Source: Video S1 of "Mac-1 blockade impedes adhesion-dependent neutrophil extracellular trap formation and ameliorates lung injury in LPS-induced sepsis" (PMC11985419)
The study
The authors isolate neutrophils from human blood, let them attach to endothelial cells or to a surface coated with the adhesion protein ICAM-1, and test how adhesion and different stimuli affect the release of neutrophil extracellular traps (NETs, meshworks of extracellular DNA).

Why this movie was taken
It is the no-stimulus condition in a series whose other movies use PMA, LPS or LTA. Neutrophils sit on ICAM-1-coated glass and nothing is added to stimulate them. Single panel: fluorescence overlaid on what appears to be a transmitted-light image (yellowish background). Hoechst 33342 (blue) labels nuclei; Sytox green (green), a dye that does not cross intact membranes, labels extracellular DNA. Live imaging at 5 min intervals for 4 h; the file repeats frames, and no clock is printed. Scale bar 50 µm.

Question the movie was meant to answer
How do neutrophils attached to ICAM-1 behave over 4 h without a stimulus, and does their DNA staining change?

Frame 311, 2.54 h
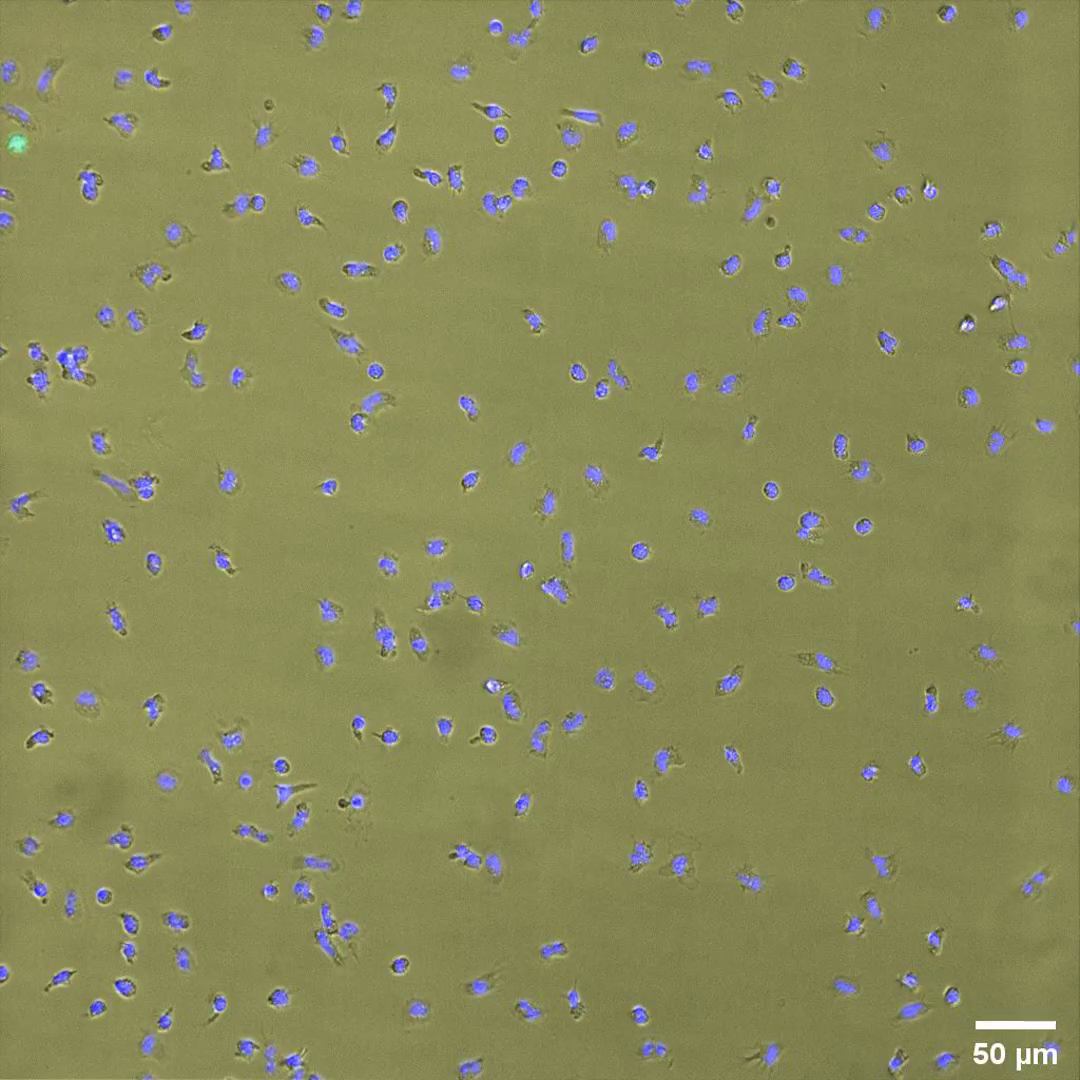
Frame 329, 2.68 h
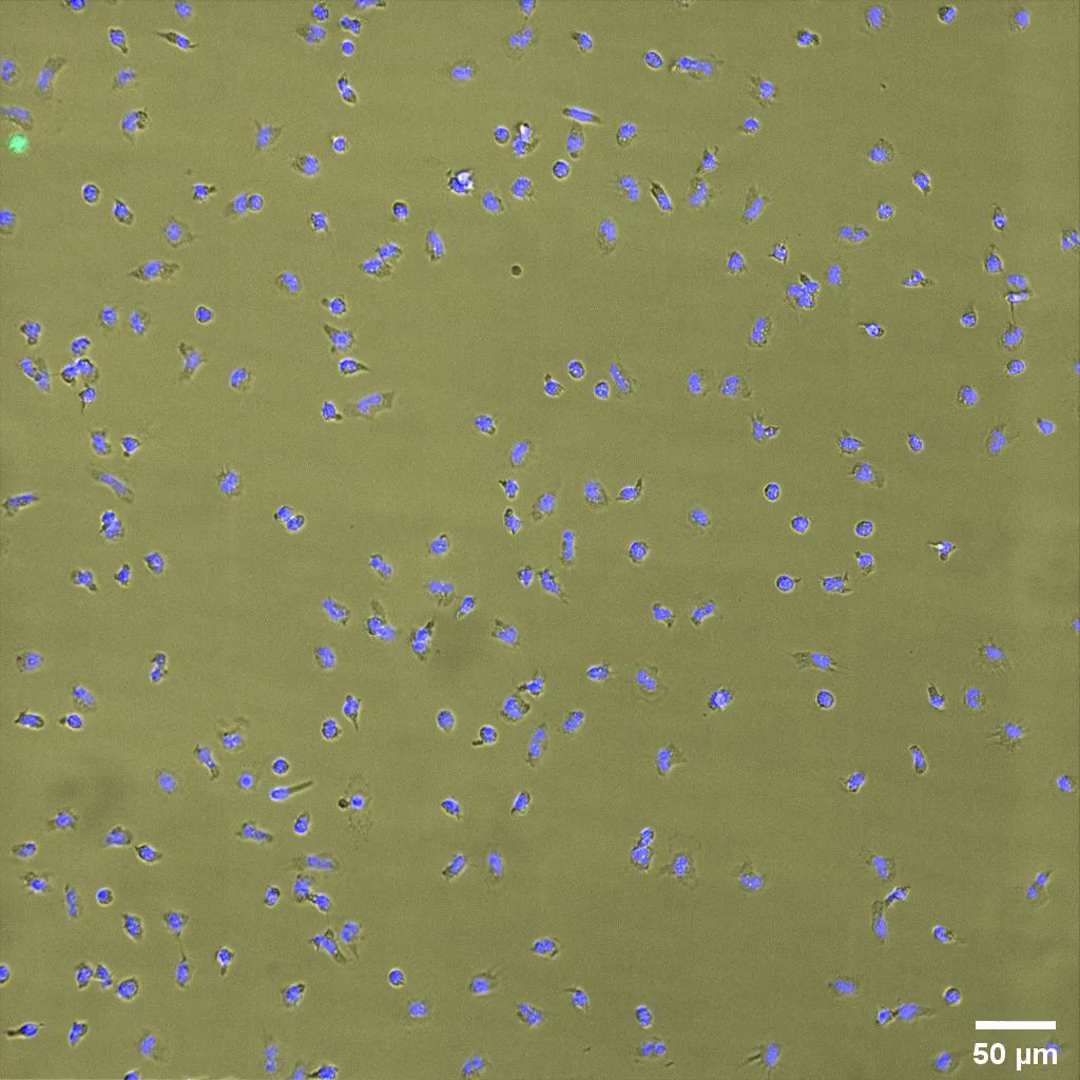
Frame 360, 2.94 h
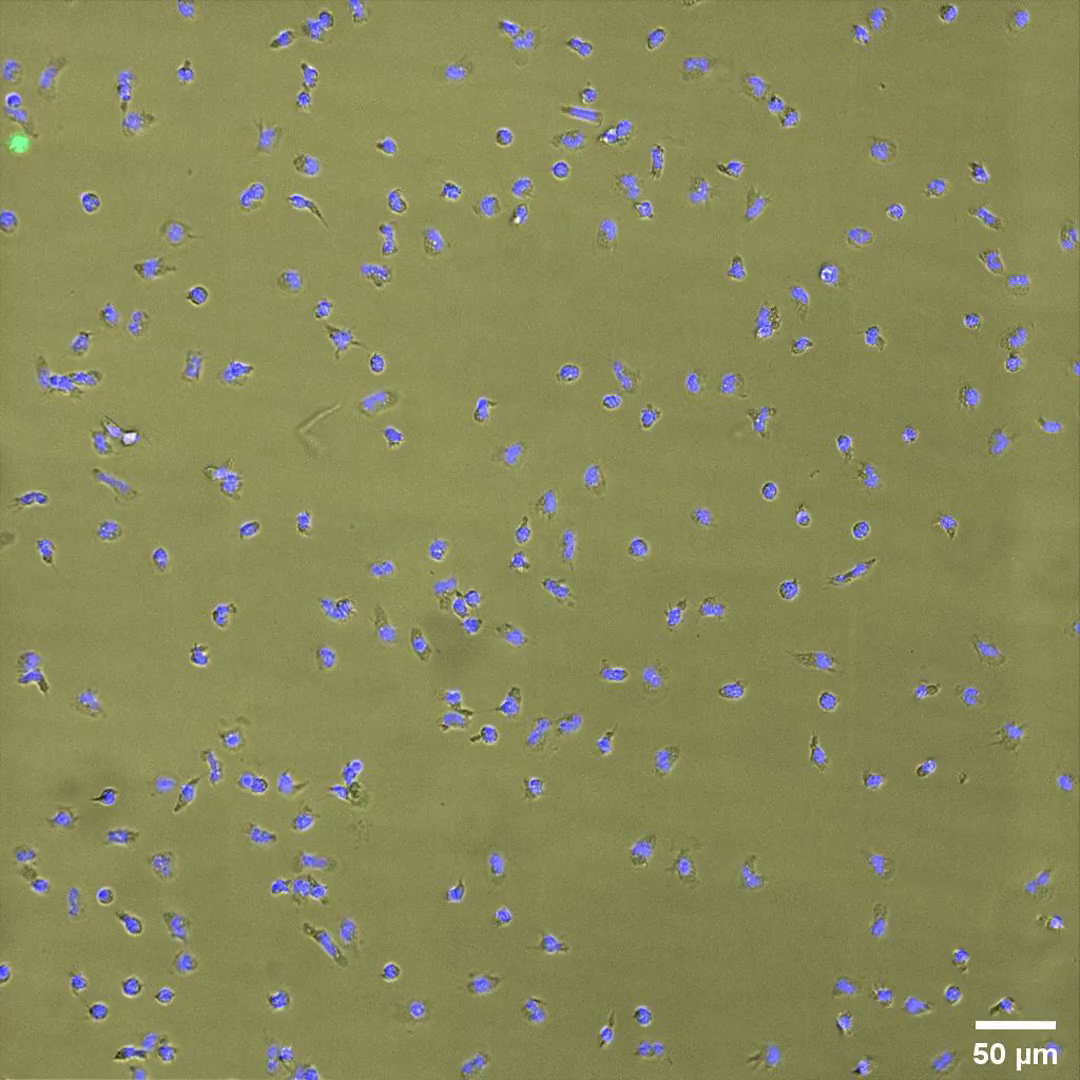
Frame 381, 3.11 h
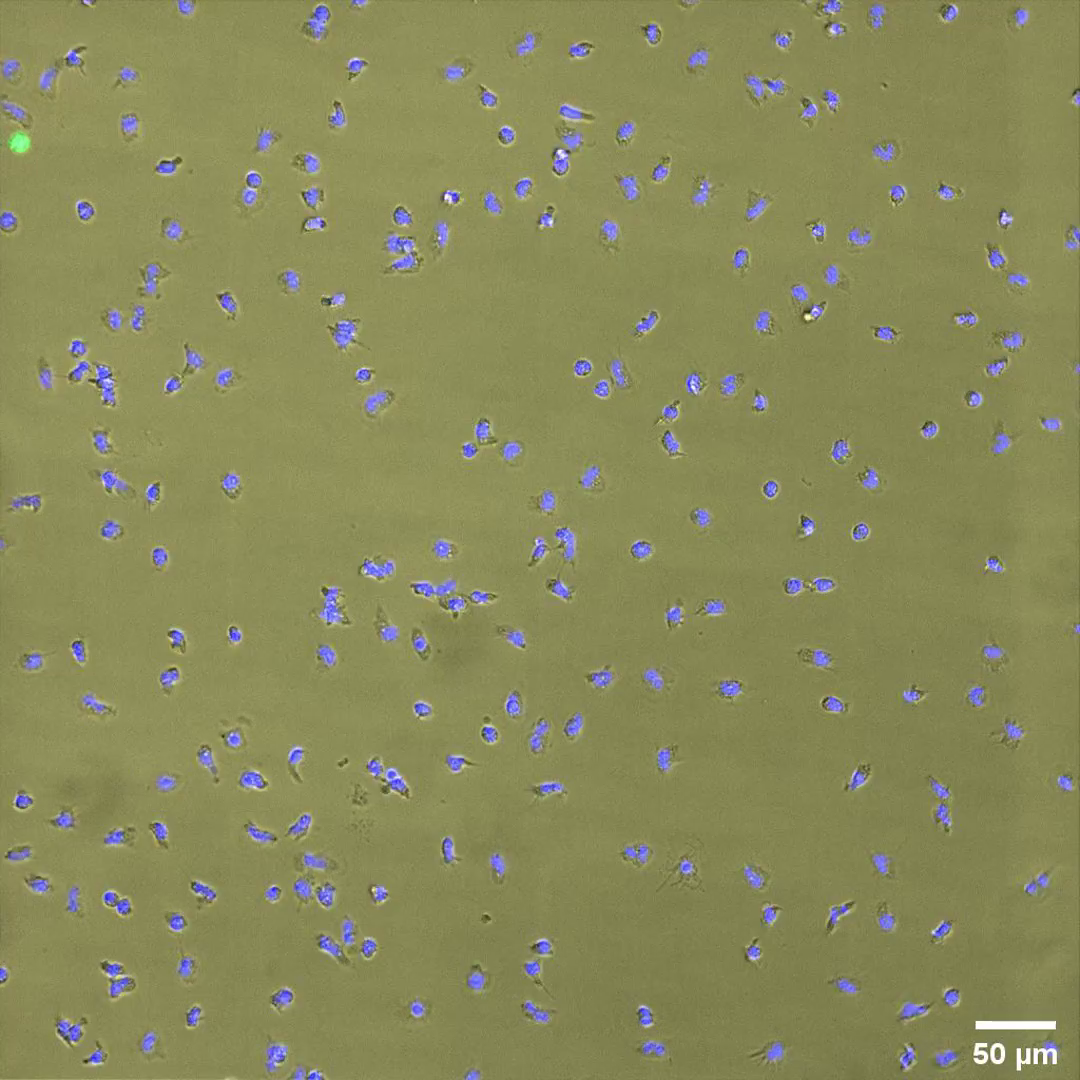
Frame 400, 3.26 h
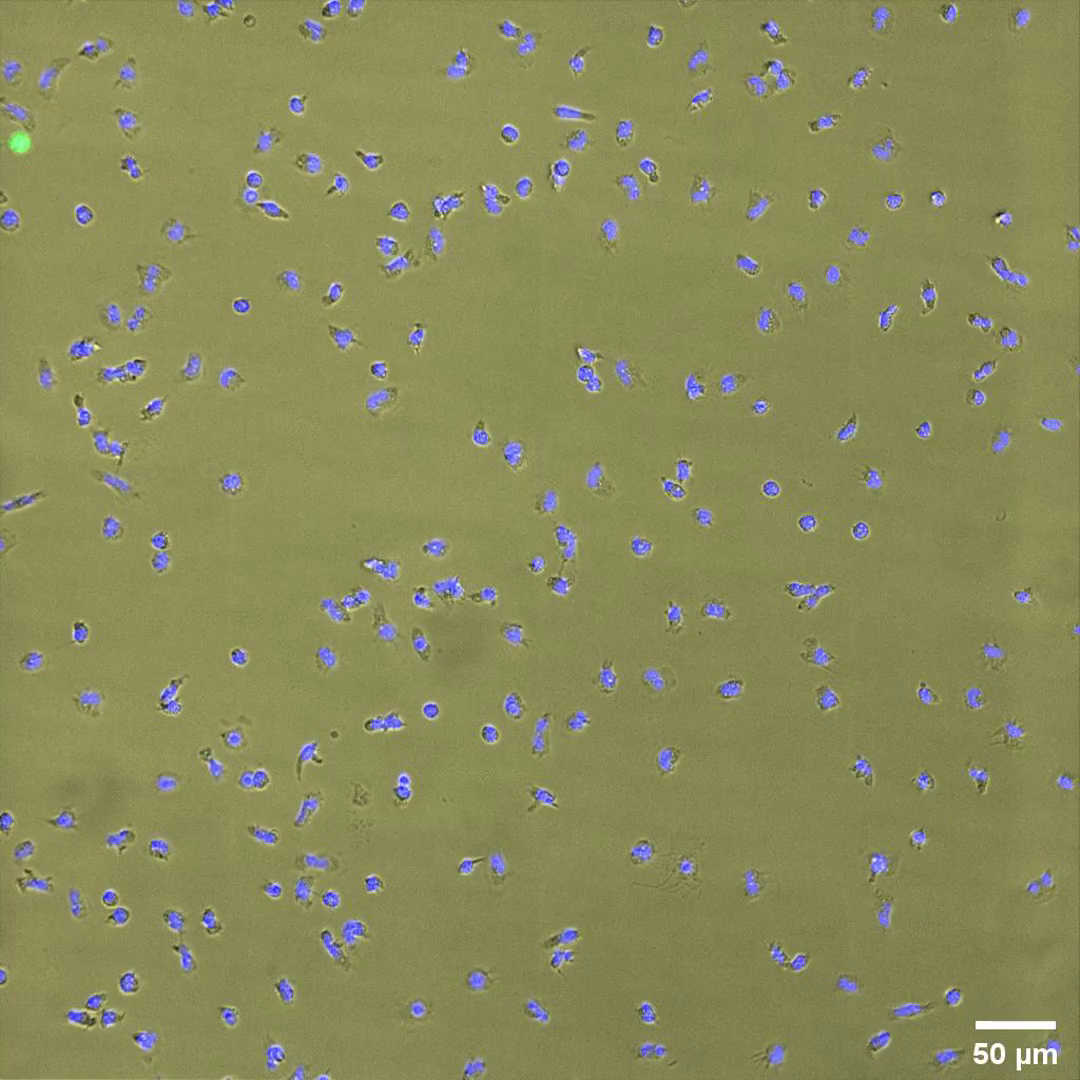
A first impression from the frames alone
Condensed neutrophil is pulled off, carried, and later yields Sytox-positive fragments. Frames show: crawlers arrive on the long-stationary condensed cell at about 2.85-2.94 h; its round nucleus then travels with a crawler and the unstained body until about 3.68 h; small irregular Sytox spots appear there from about 3.77 h and stay with the unstained body as the crawler's own nucleus moves off. Inference: neutrophils may mechanically dislodge and handle a dying neighbour, and the handling may end in rupture of the cargo rather than clean uptake. Established knowledge: neutrophils can take up dying neutrophils in other settings; uptake itself cannot be judged here.

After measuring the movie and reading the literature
Crawling neutrophils pull off a rounded neighbour that leaks
In two recordings, one rounded, stationary neutrophil each was displaced from its spot when crawling neutrophils touched it and then became stainable by a dye that enters only leaky cells, about an hour later in one case and within ten minutes in the other; whether the handling caused the leak is untested.

What could not be tested comes first. Nothing here tests whether handling ruptures the cell: there is no perturbation or death marker, and images are 5 min apart. Having a neighbour did not predict Sytox onset in Videos 3, 4 or 6. An automated census for pulled-off cells missed the known case, so no frequency is claimed.

In the unstimulated movie a spread neutrophil rounded over about an hour inside a faint veil of membrane, with a dark red-cell-sized body stuck to it. The shrinkage was mild, from about 255 to 190 px, with steady total Hoechst. A crawler touched it at 170 min. Five minutes later only a footprint remained, and the round haloed nucleus lay about 22 um away among crawlers. It was seen beside a crawler six times between 190 and 220 min, with gaps where nuclei overlap. Sytox appeared at 230 min and grew to 240 min, while the cluster lost one nucleus-equivalent of Hoechst; the remaining nucleus moved off and the green spot stayed by the dark body. That the carried nucleus leaked is the best reading, not a proof: one alternative crawler track was not verified.

The sequence recurred once, in the LPS movie. A round cell that had sat for 85 min was touched at 110 min, gone at 115 min, and a pale nucleus in the crawler cluster about 20 um away was Sytox-positive from 120 min, leaving faint green at the old site. It swelled, unlike the small spot in the main movie, so the end product is not consistent.

Evidence on cause is mixed. The delay was 55-60 min in one case and 5-10 min in the other. A third displaced cell had not leaked 10 min later, when the file ended. By eye, 6 of 8 contacted round cells in the main movie stayed put, and one of those leaked much later, after an hour beside a neighbour. In Video4 all 11 traced onsets followed 80-120 min in place. A dying cell leaking on its own schedule remains the favoured account; handling as a trigger is about 0.3.

The source paper uses the movie as a no-NET control; Figures 1-3 and the supplement text show only endpoints or captions. The nearest work opened is neutrophil cannibalism in mouse lung, with enclosed cargo in fixed tissue. New here is the live pull-off from a footprint followed by outside carriage and leakage, in two cells. Two-colour, fast confocal imaging is needed for cause and uptake.

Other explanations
1. The cell was already dying and leaked on its own schedule (about 0.55). For: spontaneous death in controls; most Video4 deaths are in place; contact does not predict onset. Against: the short delay in Video3.

2. Handling caused or hastened rupture (about 0.3). For: Video3 timing, continual contact. Against: long main-movie delay, contacted cells that stayed intact, a check.

3. Main-movie Sytox came from the crawler (about 0.1-0.15). For: a cell at (404,792) at 230 min might have left the cluster; the candidate track (393,842), (353,814), (412,835), (404,792) needs 44-63 px jumps and was not verified. Against: the departing blue nucleus has a tail and moves.

4. Sytox bound to DNA already on the dark body (about 0.03). Against: no green for 3.5 h and Hoechst loss at onset.

5. Video3 green nucleus is one of the crawlers, not the pulled cell (about 0.25). Against: the pale nucleus appears with the pulled cell's arrival and faint green stays at its old site. Integrated blue there is noisy (33-66k) because cells enter and leave, so it does not settle identity.

6. Drift or display artefact (under 0.02): drift is a fraction of a pixel per image by rough reading, displacement 35 px in one image.

7. Passive detachment followed by sticking: the tug is not resolved at 5 min intervals and remains possible.

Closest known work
NEAREST: PMC1716176 (opened by keyword). Neutrophil cannibalism in LPS-inflamed mouse lung; almost 50% of neutrophils had phagosomes at 24 h, with mainly neutrophil-derived material. Same: neutrophils handle dead neutrophils. Differs: fixed tissue, enclosed cargo, no live pull-off or leak timing.

PMC10787834 (opened by keyword): review of efferocytosis by neutrophils. Same principle; no dislodgement then leakage in passages read.

PMC10511239 (opened by keyword): neutrophils burrow into apoptotic hepatocytes, which detach from neighbours; live imaging. Differs: other target, eaten from inside, described as not destroying the cell membrane.

PMC5423591 (opened by keyword): live NETosis imaging; 4.1% positive in unstimulated cells at 3 h, imaging stopped because of spontaneous control death. Explains background leakage.

PMC9998916 (abstract only): long-lived human neutrophils internalise dead neutrophil remnants.

LEFT AS NEW: live pull-off of a rounded neutrophil from its footprint, carriage outside the handlers, and leakage afterwards (2 cells). Searches in checks found no match; limited search.

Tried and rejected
Contact predicts Sytox: rejected as a general rule (which crashed before Video2). All contacted round cells are removed: rejected, 2 of 8 by eye. Automated census of contacted and vacated sites: failed its positive control because it missed the main-movie veil cell and both (687,867) and returned the scale bar; most of the flagged cases shown were ordinary movement or nuclear splitting, and only Video3 (633,793) was a clear pull-off; its counts are not used as rates. Dwell back-trace: broken by crowding, so short dwells in Videos 3 and 6 are not evidence of carriage; it even gives 15 min for the main cell. Strong pyknosis: rejected, mild shrinkage only. Compact fragment as the signature of handling: rejected, the Video3 cell swelled to 566 px. The (16,142) event: at the image edge, a crawler was beside it at 110-115 min before green at 120 min, but its earlier position is uncertain. Uptake: not testable at 20x widefield.

